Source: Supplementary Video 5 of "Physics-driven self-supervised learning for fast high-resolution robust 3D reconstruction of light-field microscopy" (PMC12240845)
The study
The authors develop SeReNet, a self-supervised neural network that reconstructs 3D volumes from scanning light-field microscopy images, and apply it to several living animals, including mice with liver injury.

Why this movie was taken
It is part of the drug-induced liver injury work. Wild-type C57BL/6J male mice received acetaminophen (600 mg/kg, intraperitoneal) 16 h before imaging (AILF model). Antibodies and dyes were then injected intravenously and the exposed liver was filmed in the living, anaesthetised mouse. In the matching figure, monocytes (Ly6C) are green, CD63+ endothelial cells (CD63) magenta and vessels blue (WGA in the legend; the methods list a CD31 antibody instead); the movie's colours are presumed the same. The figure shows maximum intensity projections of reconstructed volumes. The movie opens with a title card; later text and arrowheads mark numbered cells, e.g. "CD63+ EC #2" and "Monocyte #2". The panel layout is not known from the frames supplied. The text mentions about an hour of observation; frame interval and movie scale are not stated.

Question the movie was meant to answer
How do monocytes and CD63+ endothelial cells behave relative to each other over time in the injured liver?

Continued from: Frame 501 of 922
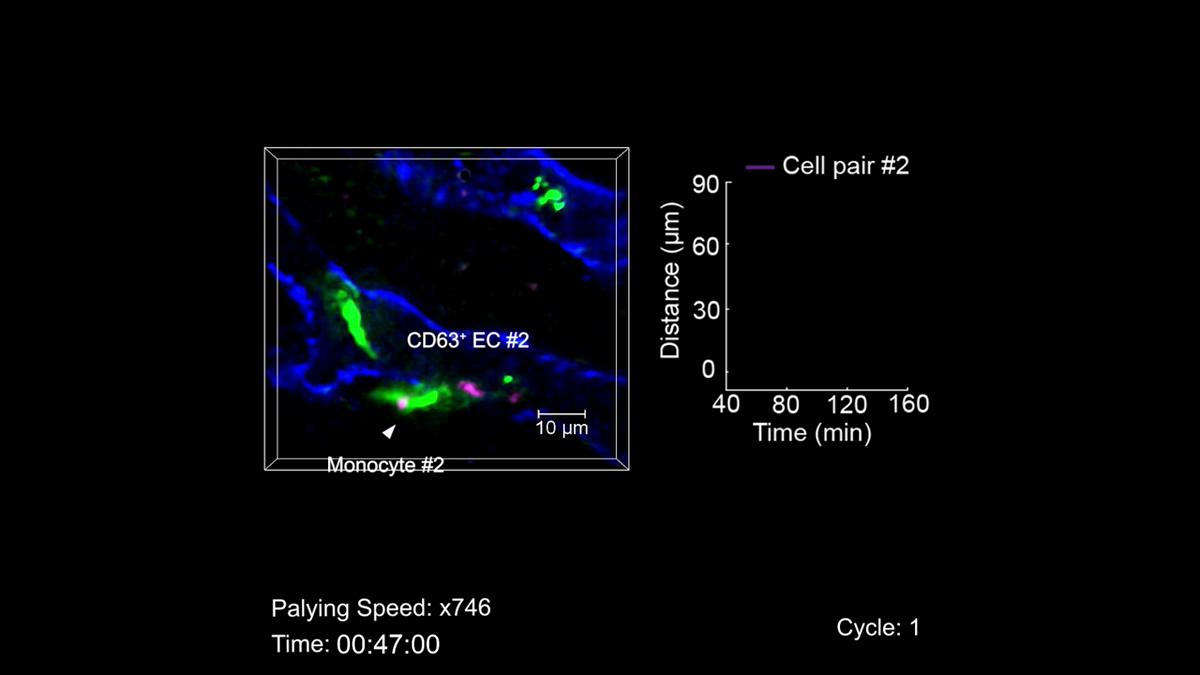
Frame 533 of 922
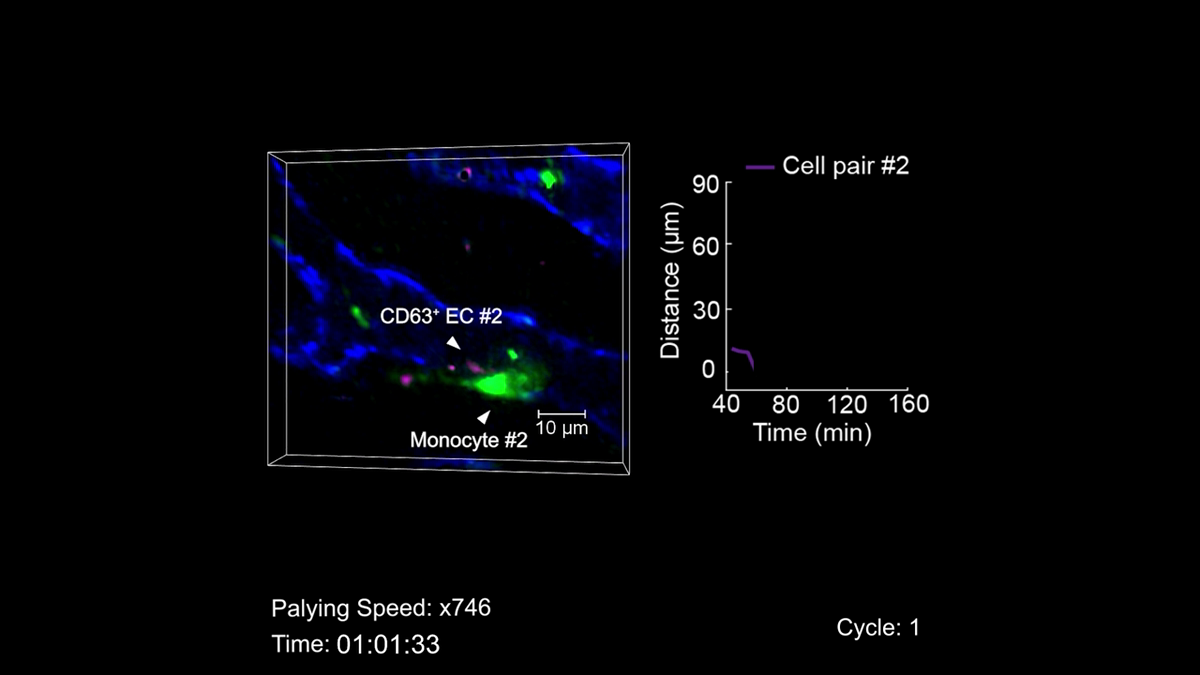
Monocyte #2 crawls onto CD63+ EC #2 by stretching forward, then pulling in its rear. It lengthens toward the CD63 patch until about 55 min; its bright body then shortens and shifts beyond a thin tail, with a broad, faint Ly6C front ahead. This fits actin-driven protrusion followed by myosin contraction and adhesion release. The body advances about 16 µm in 14.5 min, while the plotted distance falls from about 11 to 4 µm, mostly after 57 min. This shows contact, not yet retention.

The CD63 spot first overlapping the monocyte stays behind at its tail, so it probably belongs to the wall or an adherent platelet, although shed membrane is possible.

The second spindle cell crawls the opposite way and out of view, so CD63-poor wall did not hold it. Beads from its thinning tail remain, strengthening the shedding explanation. The neighbouring Ly6C cluster, however, stays put and compacts without obvious CD63, although drift is carrying it toward the edge of the imaged volume, which could hide part of it.

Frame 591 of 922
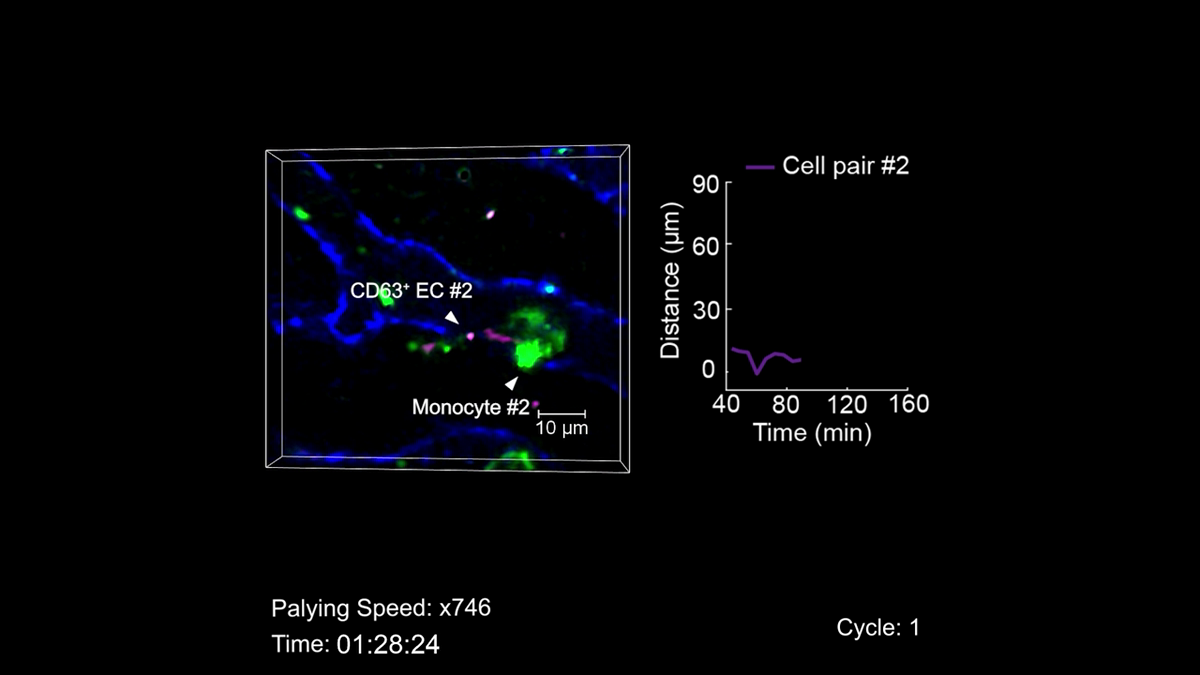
Monocyte #2 is held at CD63+ EC #2 without settling directly on it. It overshoots just after contact: the plotted distance touches zero at about 1 h 03 min, rises to about 8 µm by 1 h 15 min, then falls back to 5–6 µm as the cell spreads toward the CD63 patch from about 1 h 20 min. It then tightens and, by 1 h 28 min, opens into an arc of lobes. Its fast crawl has given way to reshaping in place, much as in monocyte #1, which fits protrusion around a lasting adhesion.

The CD63 label is seen as a dot and a streak of about 5–6 µm once the body has moved past. Both keep their distance from the CD63 spot left at the tail, and the streak is no longer than the patch was before the monocyte arrived. The crawling cell has therefore uncovered a fixed labelled structure, as expected of vessel wall or adherent platelets, rather than pulled it out.

Ly6C beads remain around the CD63 spot left behind, supporting shedding. A compact Ly6C body, about 4 µm, also stays where the departed spindle cell's tail lay; it is probably a fragment, so it is weak evidence for retention elsewhere.

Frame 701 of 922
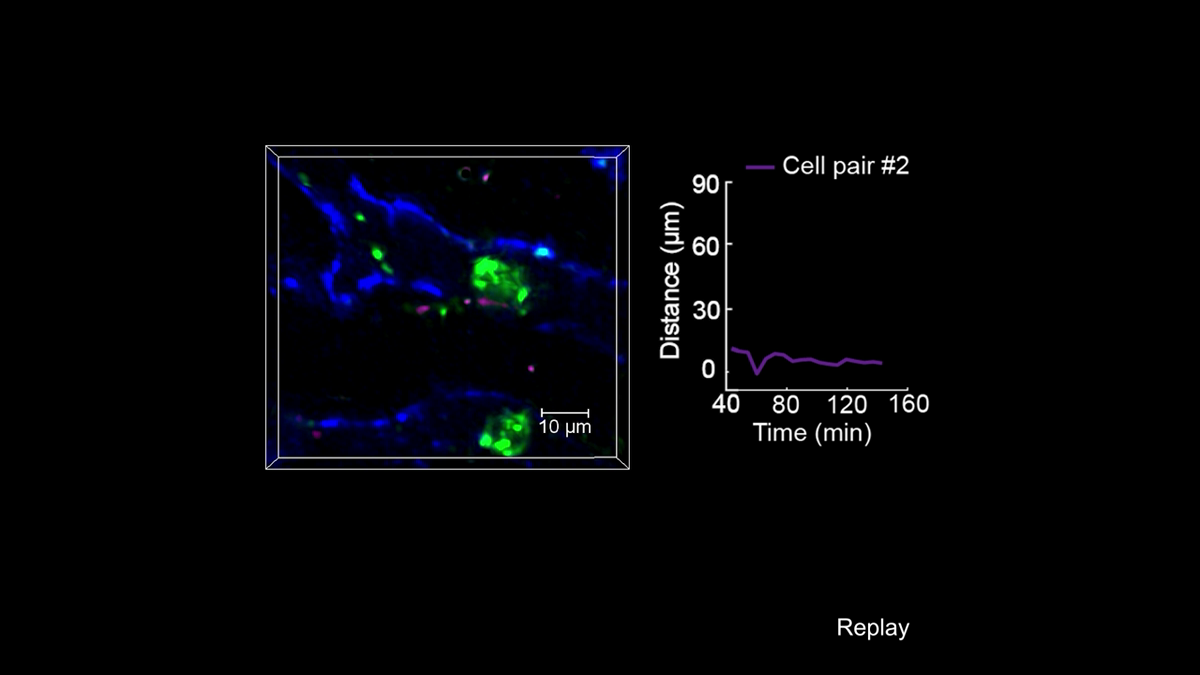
Monocyte #2 stays at CD63+ EC #2 but shifts its body around it rather than crawling away. From about 1 h 36 min it stretches roughly 20 µm across the sinusoid toward the opposite CD31-positive wall. Its bulk then gathers there by 1 h 53 min, leaving a beaded tail, and it rounds up by 2 h 03 min (the view also rotates, altering apparent overlap). The plotted distance stays at about 4–6 µm throughout, so the cell is confined nearby without sitting on the patch. Shifting integrin adhesions probably underlie this.

The CD63 streak stays in place as the body moves away from its far end, so it is not carried by the monocyte's tail; wall or adherent platelets fit better.

A Ly6C cell in a vessel on the other side of this one from the starting cluster also holds its place, without obvious CD63 beside it. It looks rounder as drift brings more of it into view, so rounding is less certain than residence. Prolonged residence is therefore not unique to CD63+ wall. Bright Ly6C spots in both cells may be internalised antibody or surface folds.

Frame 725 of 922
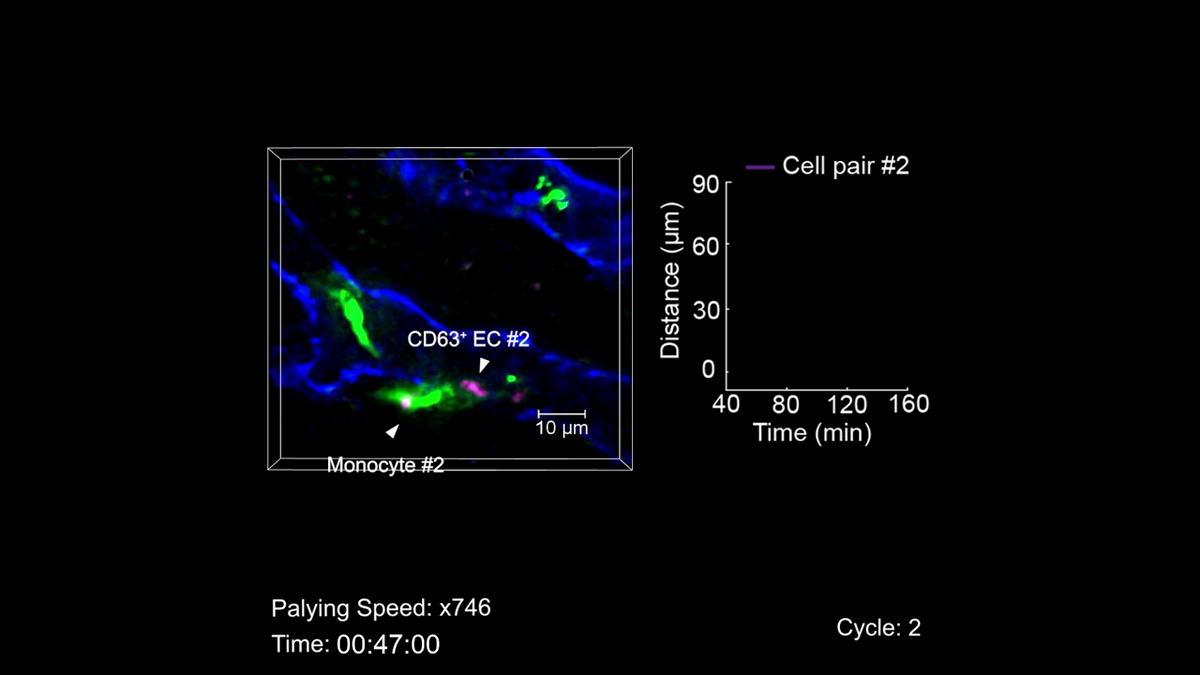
Monocyte #2 has not returned to its starting place: the clock is back at 47 min, so this is the same encounter replayed, not a new case.

Comparing start with end strengthens the case for local holding. The CD63 spot under the monocyte and the patch of CD63+ EC #2 lie about 14–15 µm apart at both times, so both appear anchored in the tissue, as expected of vessel wall or firmly adherent platelets. The monocyte travels roughly 15 µm from one to the other and changes from a spindle to a rounded cell about 12 µm across, as if polarised crawling gives way to lasting adhesion. A small Ly6C body already lies just past the patch before it arrives, perhaps left by earlier traffic.

The tissue has also drifted by about 20 µm through the imaged volume. The starting Ly6C cluster is out of view by the end, and the rounded Ly6C cell seen then lies in a different vessel, so no cell can be shown to reside away from CD63 for the whole recording.

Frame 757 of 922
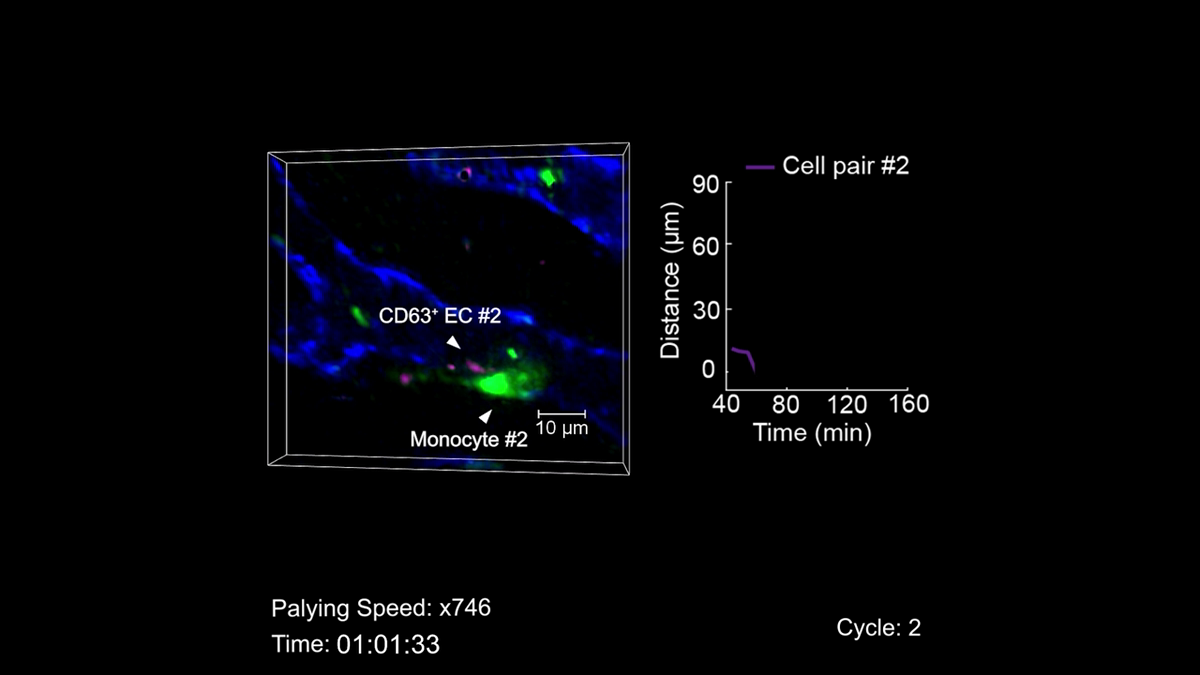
Monocyte #2 reaches CD63+ EC #2 with its front before its body arrives. This is the first approach replayed, so it adds timing rather than evidence from a new case. Until about 56 min the rear stays by the trailing CD63 spot while the cell lengthens and its faint Ly6C front already overlaps the labelled patch. The bright rear then advances roughly 8 µm in four minutes, leaving that spot and a dim tail behind. Slow protrusion followed by quick rear release suggests firm rear adhesion that finally gives way, probably under actomyosin tension.

Contact therefore precedes the zero on the distance plot, which probably tracks cell centres; low Ly6C signal at the front could conceal even earlier probing. The CD63 patch dims and shortens as the monocyte passes and begins to show again behind it at the same distance from the trailing spot, so masking by the cell explains this better than deformation of the endothelium. A smaller CD63 spot farther ahead is lost under the spreading front; covering is more secure than uptake.

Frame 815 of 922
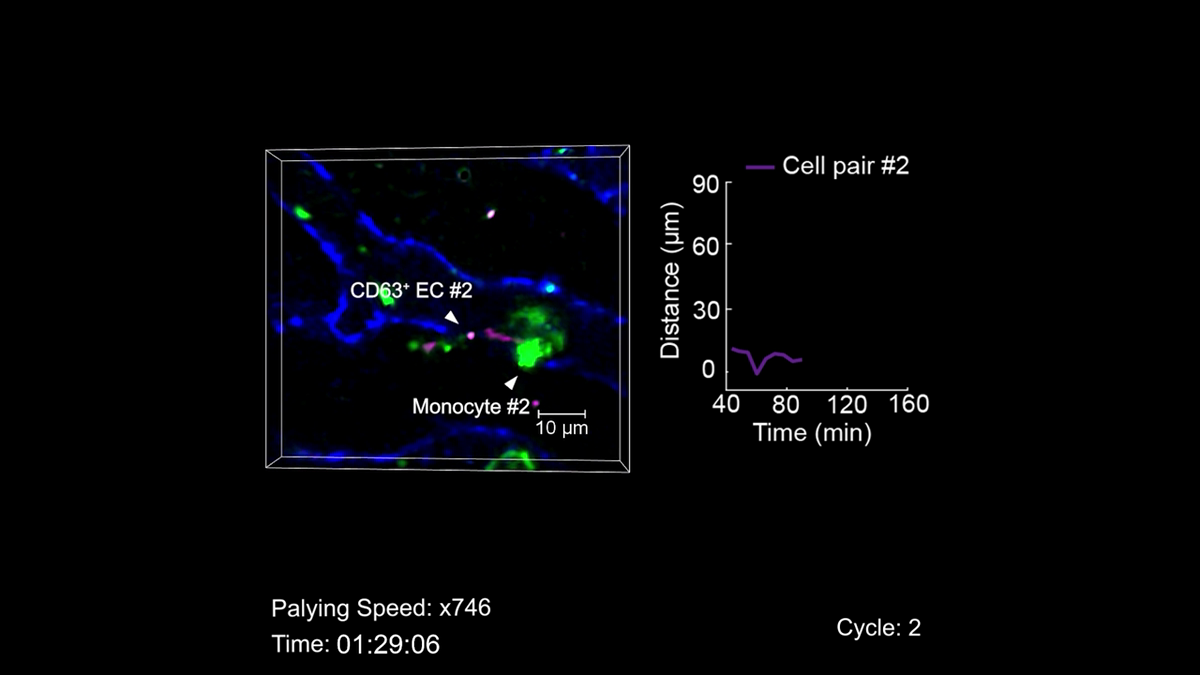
Monocyte #2 switches from travelling to probing the wall at CD63+ EC #2. In this replay the front fans out broadly and faintly across the sinusoid by 1 h 15 min, draws back over the CD63 patch by 1 h 20 min, and folds into lobes by 1 h 29 min, while the cell gains little ground. Actin-driven spreading and retraction around a retained adhesion would explain this.

The CD63 streak shows at about 5 µm near 1 h 15 min, looks shorter while the monocyte overlaps it, then is back to the same length at 1 h 29 min, in the same place. The cell is covering and uncovering a fixed labelled structure.

Behind it, the dim tail gives way to separate Ly6C beads around the stationary CD63 spot, and the departed spindle cell's elongated remnant becomes compact; both suggest shed membrane. A curved Ly6C cell becomes clear in the vessel opposite from about 1 h 25 min, but Ly6C was already glimpsed at that edge near 1 h 05 min and the tissue is drifting to bring that vessel into view, so when it arrived cannot be told.

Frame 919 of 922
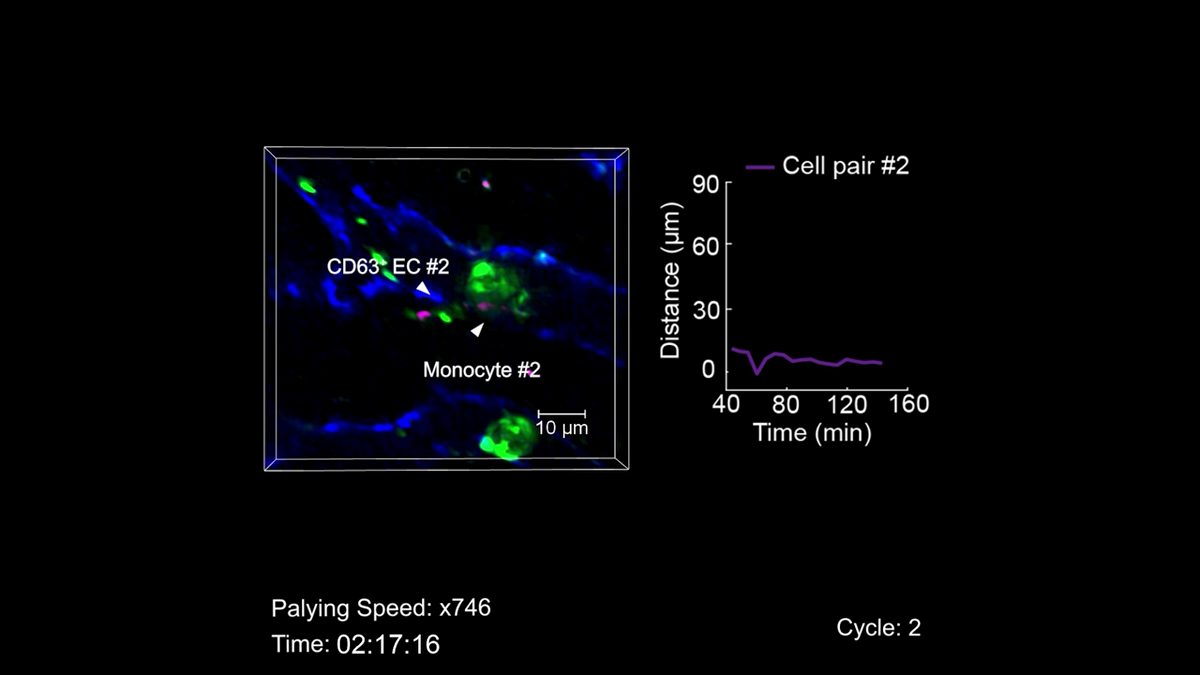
Monocyte #2 turns back and rounds up beside CD63+ EC #2 instead of crawling on. In this replay, it draws into a band across the sinusoid by 1 h 45 min, then moves its bulk to the opposite side, leaving Ly6C beads by the far end of the CD63 streak. By 2 h 17 min its body lies about 8 µm back along the vessel. The plotted distance stays near 4–6 µm, giving a stay of about 75 min. Reversing while remaining nearby suggests local confinement, probably by shifting integrin adhesions, though vessel geometry could contribute. The streak dims at about 2 h 12 min but shows again in the same place by 2 h 17 min, so brief masking or a depth shift is more likely than loss of CD63.

The Ly6C cell in the neighbouring vessel remains in place for about 50 min without obvious CD63, so prolonged residence occurs away from it too. The two cases support recruitment by contact and retention, but do not show that CD63 causes it, or attraction from afar.

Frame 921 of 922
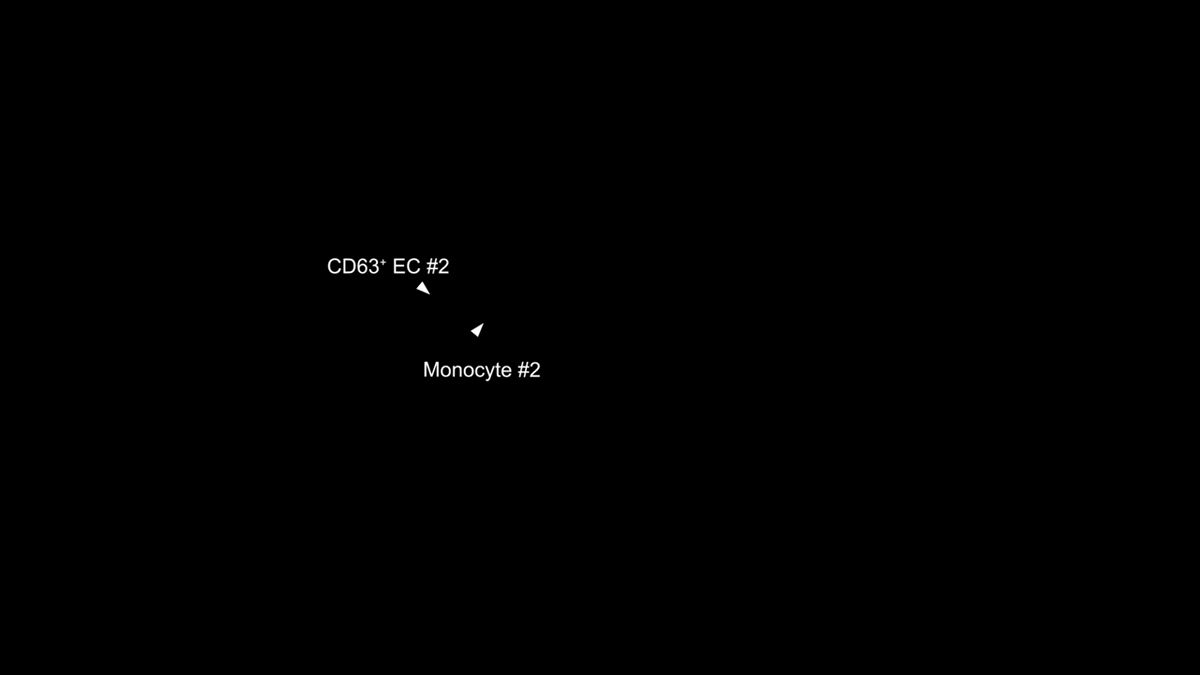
The imaged tissue has gone and only the cell labels remain, so neither monocyte #2 nor CD63+ EC #2 did anything that can be read here; the loss of Ly6C, CD63 and CD31 signal is the end of the clip, not detachment or cell death.

The last biological state is therefore 2 h 17 min, with monocyte #2 rounded beside the dim CD63 streak. Like monocyte #1, it is still there when observation stops, so both stays are minimum durations, and later crossing of the wall, maturation into a macrophage or return to the blood remains unseen. What the two cases share is slow crawling to a CD63-bearing site, then prolonged reshaping close to it. Activated endothelium probably strengthens adhesion there, but testing that would need many unselected monocytes, CD63-negative wall for comparison, and blockade of CD63 or P-selectin.

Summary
In the acetaminophen-injured liver, Ly6C+ monocytes crawl along CD31+ sinusoids, and two labelled cells then stay at or near CD63+ endothelium. Monocyte #1 starts at 46 min 30 s, follows a bend in the vessel and reaches CD63+ EC #1 at about 1 h 36 min. It moves at roughly 1–3 µm/min, far too slowly for passive carriage by blood, so integrin adhesion and actin-driven crawling are probable. It leaves Ly6C beads on the wall behind it. It then spreads, tightens and extends arms, still overlapping the CD63 spots at 3 h 00 min 30 s.

Monocyte #2 starts at 47 min about 11 µm from CD63+ EC #2. Its front touches the patch by about 56 min, then its rear releases. It overshoots to about 8 µm by 1 h 15 min, returns, and stays roughly 4–6 µm away, rounded, at 2 h 17 min, while the CD63 label keeps its place and length. Activated endothelium probably strengthens adhesion at both sites. Neither departure nor wall crossing was seen, and each second cycle replays the same encounter.

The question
Partly answered. Both monocytes approach a CD63+ site that was already present, then switch from travelling to prolonged reshaping nearby, for about 75 min or more each. Frames 51–251 show this for pair #1, and frames 501–701 for pair #2, with detail in the replay up to frame 919. This supports contact followed by local retention. It does not show attraction from a distance, or that CD63 causes the retention: there are two probably chosen pairs, adherent platelets could carry CD63, and vessel geometry may contribute. In case 2, a Ly6C cell also stays about 50 min without obvious CD63, while another crawls away, so residence is not exclusive to CD63+ wall.

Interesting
First, crawling monocytes leave Ly6C beads behind thinning tails, and those of monocyte #1 keep their places on its route for about two hours. They could be torn adhesion membrane or migrasome-like remnants; in embryos, monocyte migrasomes recruit further monocytes (PMC12365025), so they might mark a path here too. I am fairly sure they are shed; platelets are an alternative. A membrane reporter with a CD41 platelet label, followed by electron microscopy, would test this.

Second, monocyte #2 leaves one CD63 spot and lingers near another about 15 µm away. CD63 signal alone may therefore not hold a cell; P-selectin, ICAM-1 or local flow may decide. I am confident of the movement, but unsure of the cause. Co-labelling these molecules, mapping flow and using blocking antibodies would help.

Third, monocyte #1 slows from about 3 to 1 µm/min at a vessel bend, before contact. Sinusoid shape may favour arrest, with CD63+ wall prolonging it. My confidence is low, from one cell. Many unselected tracks, compared across bends and straight segments with and without CD63, would test it.

